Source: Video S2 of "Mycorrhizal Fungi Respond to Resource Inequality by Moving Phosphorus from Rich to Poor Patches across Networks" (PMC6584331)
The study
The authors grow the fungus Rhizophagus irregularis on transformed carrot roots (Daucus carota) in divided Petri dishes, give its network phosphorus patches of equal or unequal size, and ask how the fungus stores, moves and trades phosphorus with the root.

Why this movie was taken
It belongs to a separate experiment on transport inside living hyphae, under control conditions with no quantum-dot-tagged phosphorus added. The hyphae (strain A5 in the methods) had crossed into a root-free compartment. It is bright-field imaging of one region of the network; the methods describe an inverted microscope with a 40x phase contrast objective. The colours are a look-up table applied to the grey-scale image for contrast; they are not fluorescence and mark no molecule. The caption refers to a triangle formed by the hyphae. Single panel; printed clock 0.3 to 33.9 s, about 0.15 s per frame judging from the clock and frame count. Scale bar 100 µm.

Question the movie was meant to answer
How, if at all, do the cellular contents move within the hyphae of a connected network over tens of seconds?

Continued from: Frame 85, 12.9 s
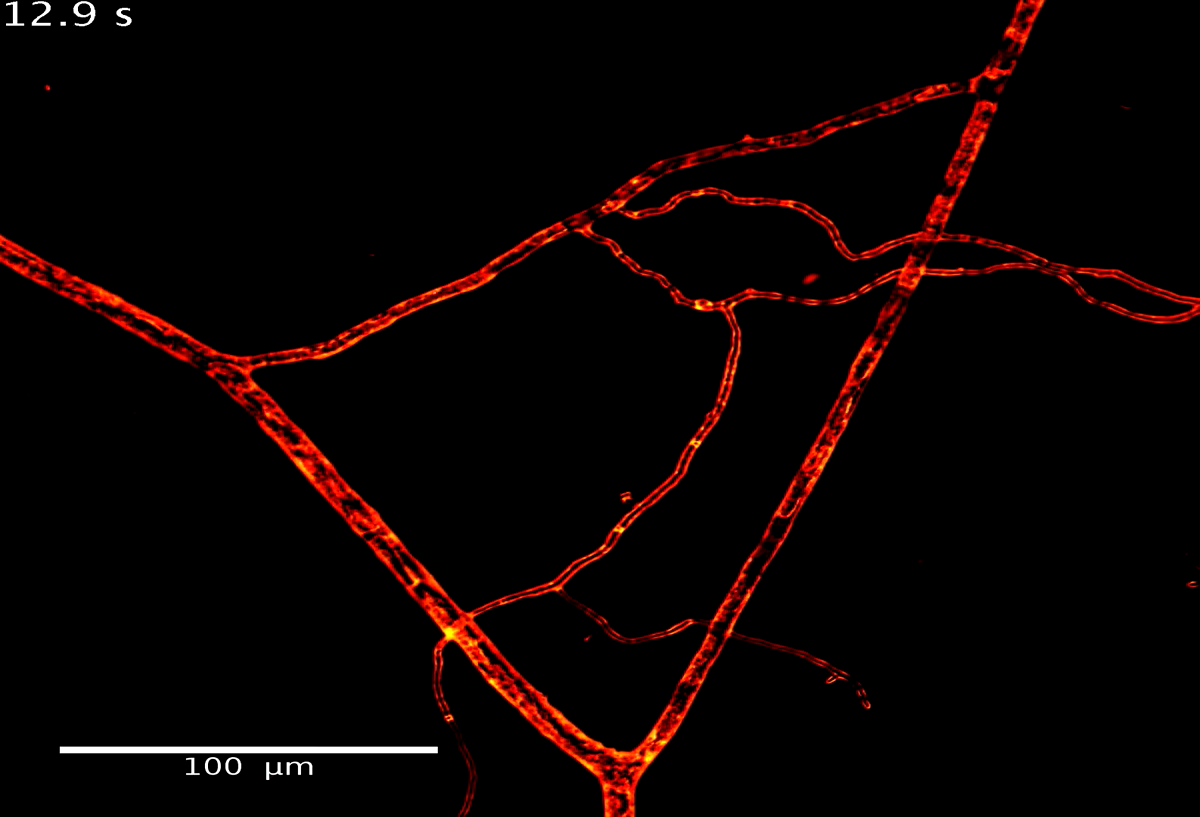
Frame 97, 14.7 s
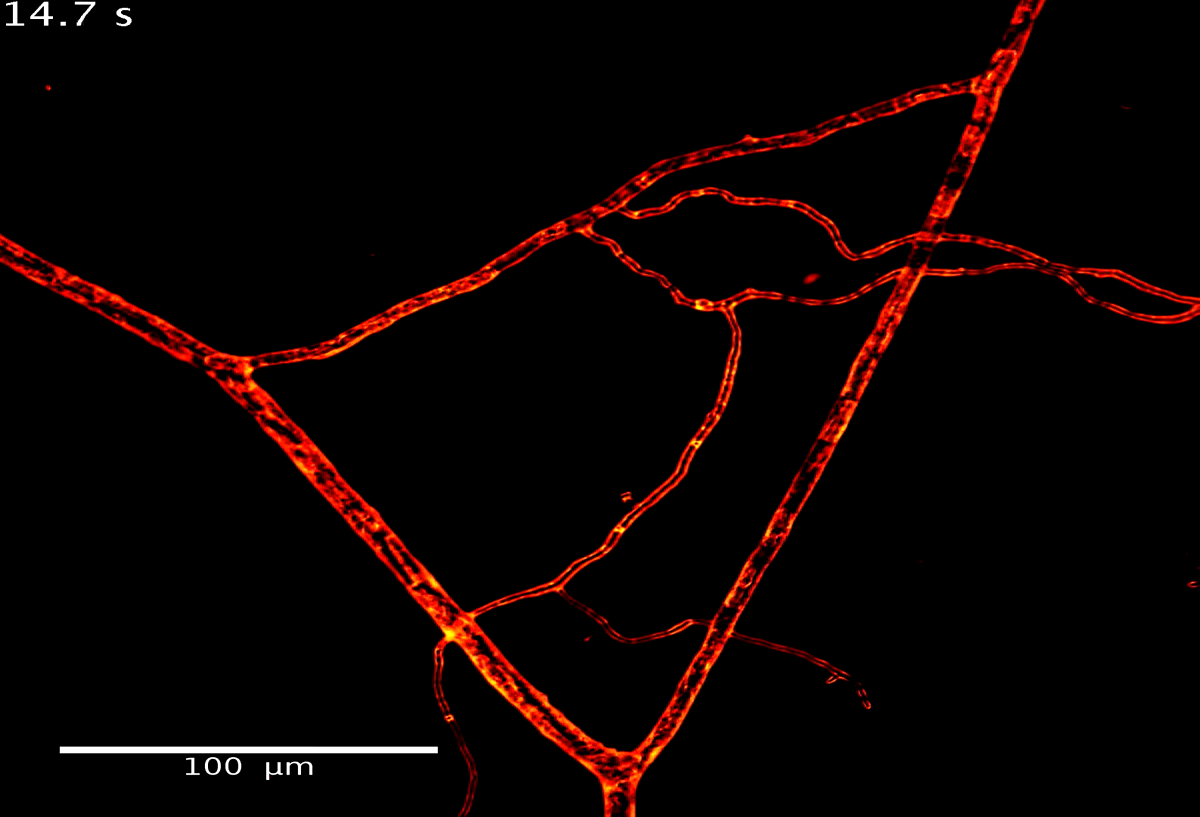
The right-hand hypha has fully reversed and now carries its cytoplasm away from the trunk about as fast as it earlier flowed in. The rounded lower end of the granular block below the fine-branch crossings retreats 20-25 µm in 1.8 s, peaking near 14 µm/s, and the smooth stretch behind it follows. A small block higher up moves past both fine-branch crossings at about 11-12 µm/s. Above the bridge junction the contents also move away, at about 9 µm/s, so most of the returning cytoplasm continues up the network rather than into the bridge. The trunk supplies the column from below, moving up into the corner at 4-5 µm/s.

Because blocks and gaps reverse together with their order preserved, the pressure difference along the tube has probably changed sign; switched motor-driven streaming is less likely but not excluded.

The bridge responds unevenly. Near the right-hand junction it still carries material toward the left hypha at 2-3 µm/s, while its far half stalls and then slips slightly back. The left hypha does not reverse: its granules continue away from the trunk at 3-4 µm/s, and the elongated smooth body there comes to rest. The fine branches keep their distinct inclusions despite the reversal beside them.

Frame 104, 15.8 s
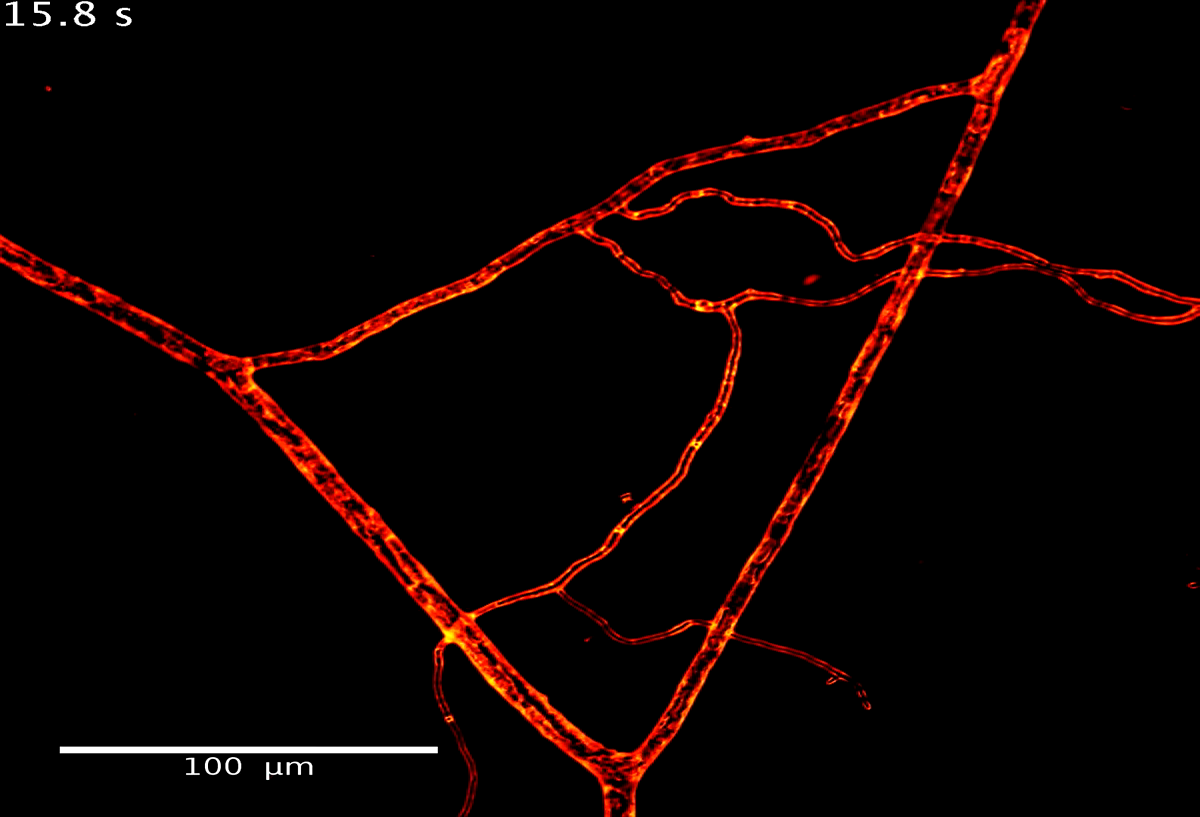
The right-hand hypha's backward stream loses speed without quite stopping. The lower end of the large granular block below the fine-branch crossings and the lower edge of the small block above them both move away from the trunk by about 5-7 µm in 1.1 s, starting near 8 µm/s and ending near 2 µm/s. Their simultaneous slowing fits a column whose driving pressure difference is fading, although pausing of coordinated motors could look similar. It is too soon to say whether this leads to another turnaround.

Granular material has built up in the bridge junction and the hypha just above it, where contents also still drift away, so the returning cytoplasm continues up the network.

As the reversal weakens, the near part of the bridge recovers to about 4-5 µm/s toward the left hypha, while its far part stays almost still. The left hypha continues to move granules away from the trunk, now only at 2-3 µm/s. That direction has held while the right-hand hypha reversed, so the two sides are not driven as one. The bright body at the left fine-branch junction and the fine-branch inclusions stay put.

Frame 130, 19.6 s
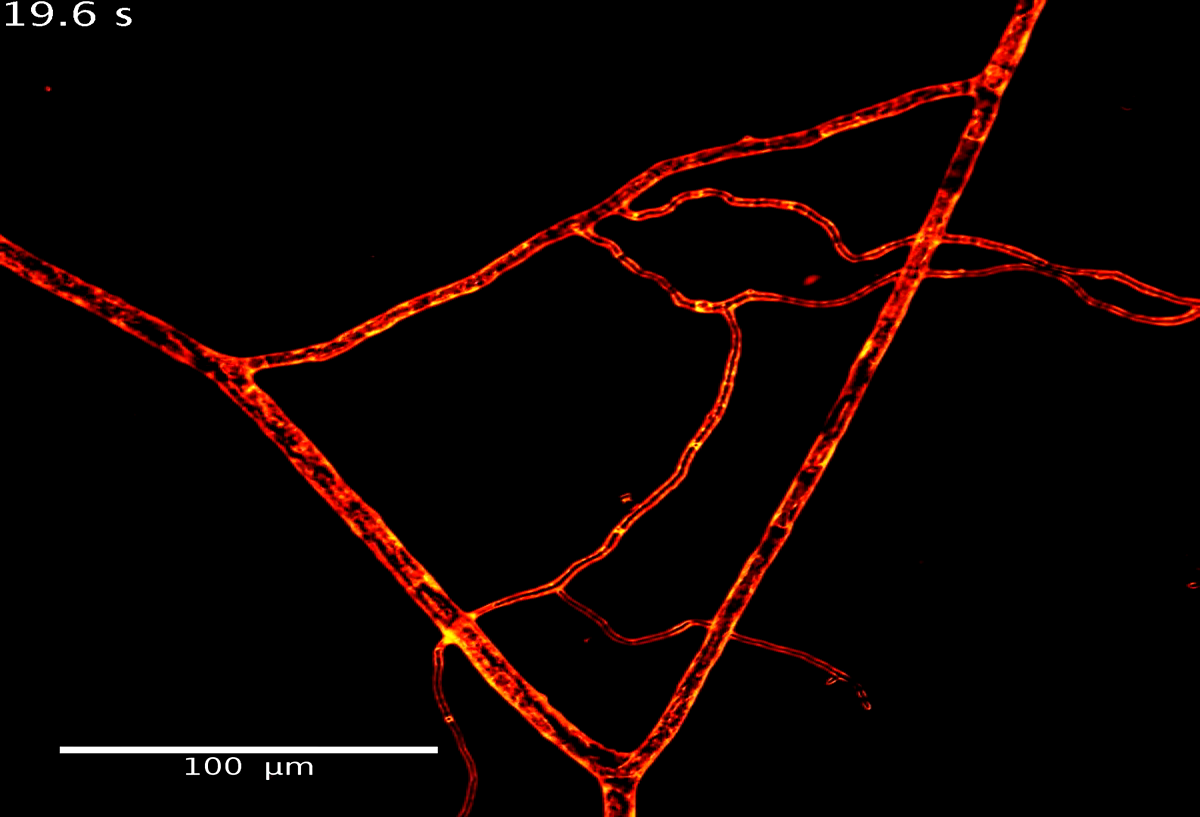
The right-hand hypha keeps returning cytoplasm away from the trunk, at well under half its earlier reverse speed, so the slowing at 15.8 s was a lull rather than another turnaround. The lower edge of the small granular block above the fine-branch crossings moves about 15 µm toward the bridge junction in 3.8 s. The pace rises from about 2 to about 6 µm/s near 18 s and falls back to 2-3 µm/s by the end. Such speeds alone could be motor transport, but blocks and gaps still travel in order as one column, so a weak, fluctuating pressure difference is probably driving it. Toward the end a rounded, smooth-centred body, possibly a vacuole, occupies the bridge junction.

The bridge runs steadily the other way, toward the left hypha, at about 4 µm/s near the right-hand junction and 2-4 µm/s farther along. Its slow stream seems indifferent to the swings next to it, so it may be motor-driven.

In the left hypha two movements overlap: granules keep leaving the trunk side at 2-4 µm/s, while the granular head of the elongated body drifts back toward the trunk at about 2 µm/s. Traffic in one tube can therefore run both ways. The trunk contents are almost still. The fine branches keep their distinct inclusions.

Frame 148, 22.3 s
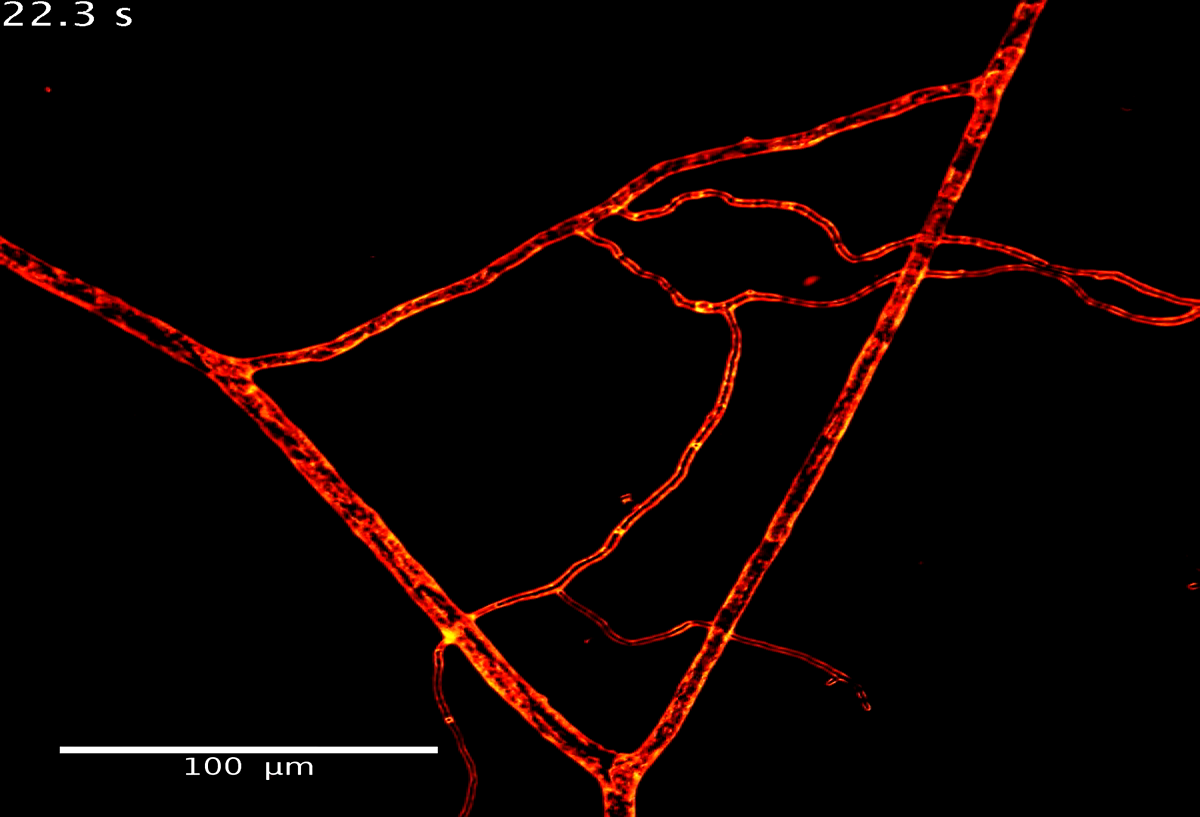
The right-hand hypha turns around a second time and again drives its cytoplasm toward the trunk. Its contents come to rest at about 20.2 s, so the slowing at 19.6 s led into this reversal. They are moving trunkward at about 5 µm/s by 20.8 s, 10 µm/s by 21.4 s and nearly 20 µm/s by 22.0 s; a bright clump below the fine-branch crossings, the smooth gap below the bridge junction and the block farther down all advance about 20 µm, still in order. Accelerating together like this probably reflects a pressure difference that has flipped sign again; a column that switches direction within seconds is harder, though not impossible, to explain by coordinated motors.

The destination has changed since the first run. Granules now fill the trunk corner, where the contents had been smoother, and the trunk's own contents begin to move downward, so this delivery goes into the trunk itself. A granular block also occupies the hypha just above the bridge junction, a likely source of further supply.

The bridge carries material toward the left hypha at a steady 4-6 µm/s, and the left hypha still moves granules away from the trunk at about 3.5 µm/s. Neither changes direction with the right-hand column. The fine branches keep their distinct inclusions.

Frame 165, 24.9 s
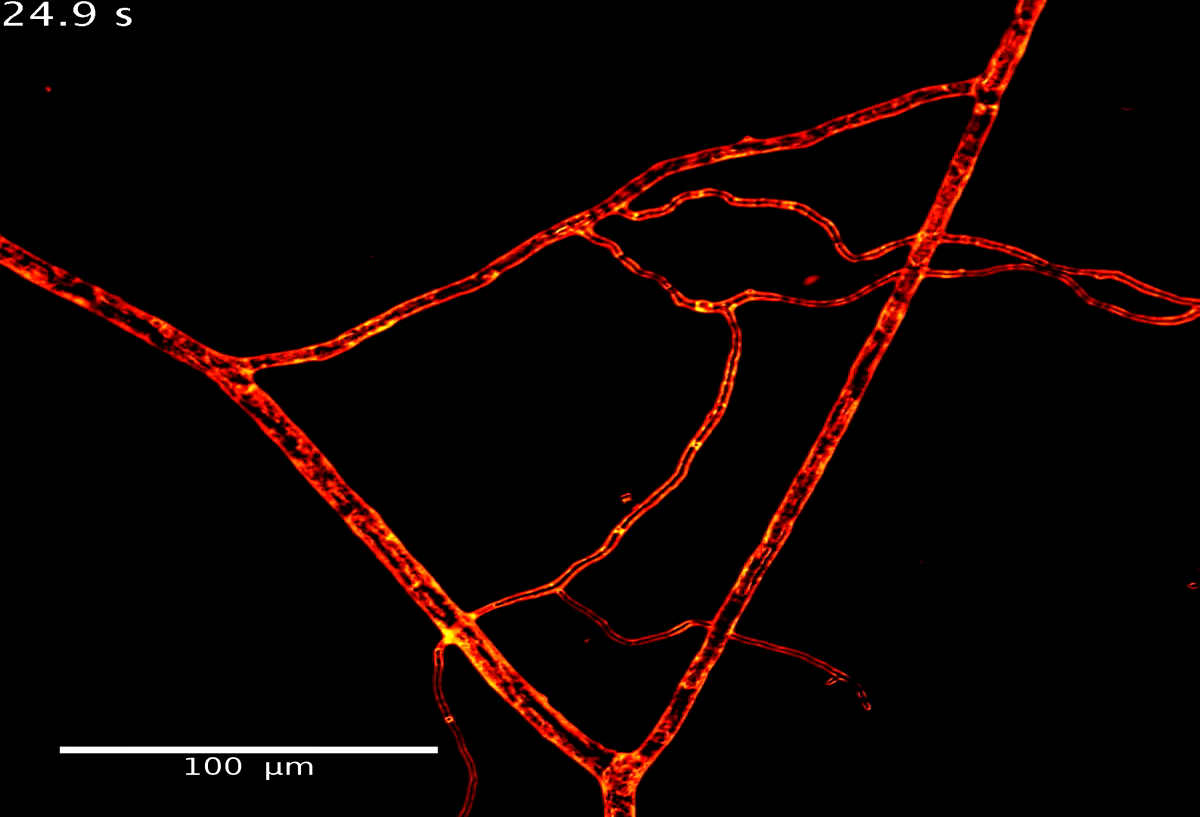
The right-hand hypha reaches its fastest flow so far, about 20-24 µm/s toward the trunk at 22.5-23 s, then slows steadily to 17-18 µm/s by 23.8 s, about 13 µm/s by 24.4 s and 7-8 µm/s by the end. Over the interval the column travels more than 40 µm. The peak is well above usual fungal motor speeds, so it strengthens the case for pressure-driven bulk flow; transient speeds of this order have been reported in this species (PMC11882455).

The trunk now takes the delivery. A granular plug from the right-hand hypha fills the corner and moves down into the trunk at about 3-5 µm/s, while the adjoining mouth of the left hypha stays smooth, with only thin files of granules leaving along it. In the first run the right-hand stream had fed mainly the left hypha.

New material keeps arriving from farther up the network: granular blocks follow the gap past the crossings, and a smooth, rounded body, perhaps a vacuole, lies at the bridge junction by the end.

The bridge runs at about 6 µm/s toward the left hypha along its whole length, a quarter to a third of the peak, and the left hypha continues away from the trunk at 3-4 µm/s. The fine branches keep their distinct inclusions even beside this surge.

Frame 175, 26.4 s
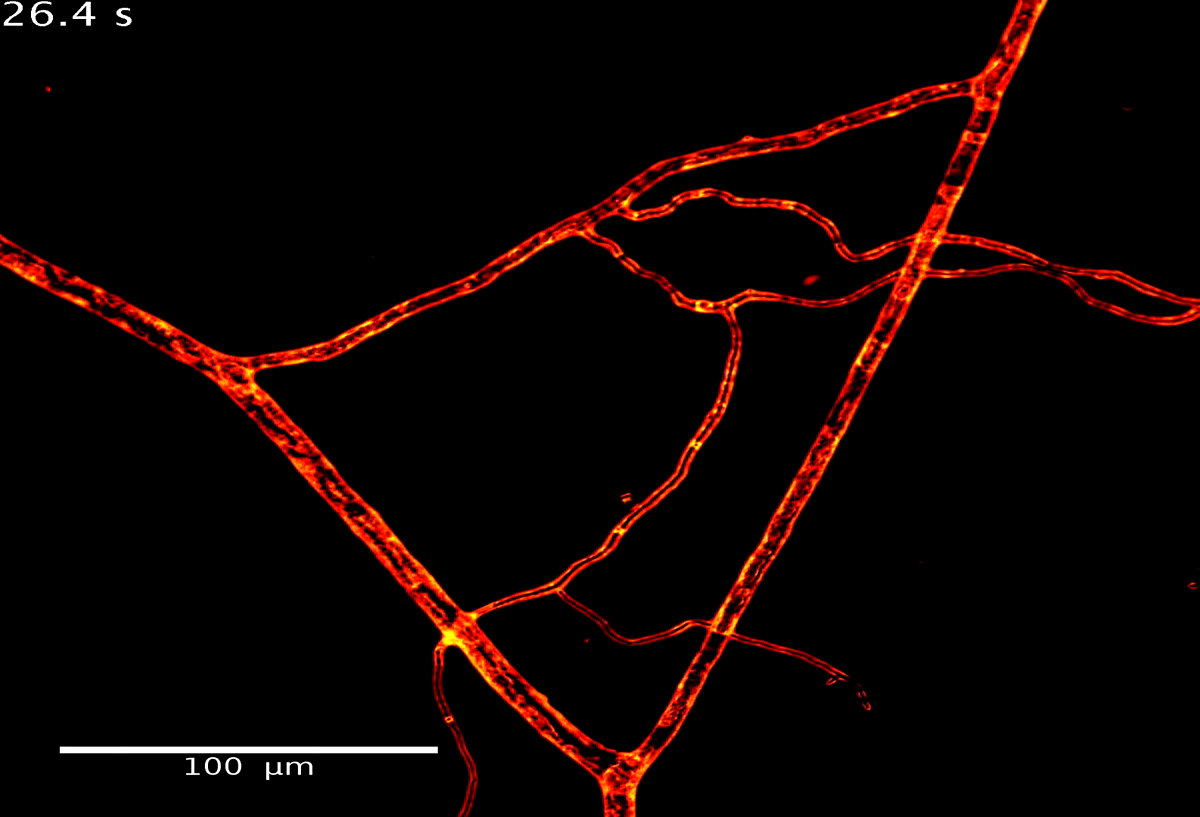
The right-hand hypha still drives its cytoplasm toward the trunk, but the second run is losing strength. The smooth, rounded body that lay in the bridge junction has moved into the hypha just below. Its lower boundary, the gap ahead of it and a bright clump below the upper fine-branch crossings each advance about 8-11 µm in 1.5 s, roughly 6-7 µm/s and about a third of the earlier surge. Their shared slowing, with order kept, probably reflects a fading pressure difference. Within one smooth stretch a small granule meanwhile creeps the opposite way, away from the trunk at about 1.5 µm/s. A second, slower transport therefore continues beside the bulk column, probably motor-driven.

The bridge carries streaks toward the left hypha at about 4-5 µm/s along its whole length, almost as fast as the fading main stream. The left hypha keeps moving its granules away from the trunk at 3-4 µm/s. At these speeds bulk flow and motors cannot be separated, but the steadiness of both streams while the right-hand column swings suggests a different driver from the column's.

The fine branches keep their inclusions.

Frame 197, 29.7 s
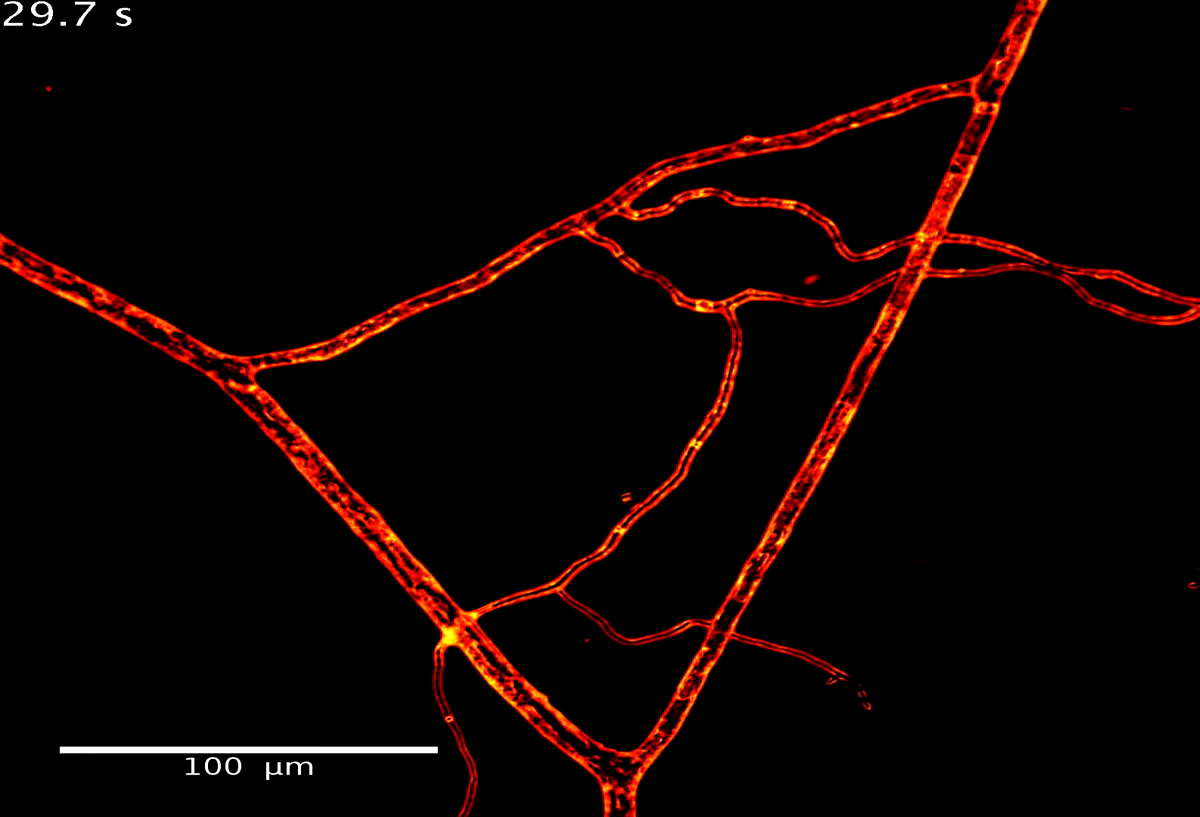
The right-hand hypha ends its second run and turns around a third time, as part of a change that reaches the whole triangle. Its contents creep on toward the trunk until about 27.5 s, come to rest, and by 28.6-29.2 s run back at about 10 µm/s, easing to about 6 µm/s at the end. The column ends about 10 µm closer to the bridge junction, so the pressure difference along it has probably changed sign again.

At about 28 s smooth material enters the upper left junction, apparently from the hypha beyond the triangle. The granules that lay there are pushed two ways: into the bridge toward the right-hand junction at about 17 µm/s, and down the left hypha toward the trunk at roughly 15-20 µm/s. This fast entry from the left starts with the right-hand reversal, so one pressure disturbance may have reached all three sides.

The slow streams do not give way. In the bridge, streaks still travel toward the left hypha at 3-4 µm/s, and in the left hypha granules still leave the trunk at 3-5 µm/s, through or beside the fast incoming material. Traffic in both tubes is thus plainly two-way, as bulk flow through the core with motor transport along the edges would give.

Smoother contents replace granules in the trunk corner, which fits withdrawal into the right-hand hypha. The fine branches keep their inclusions.

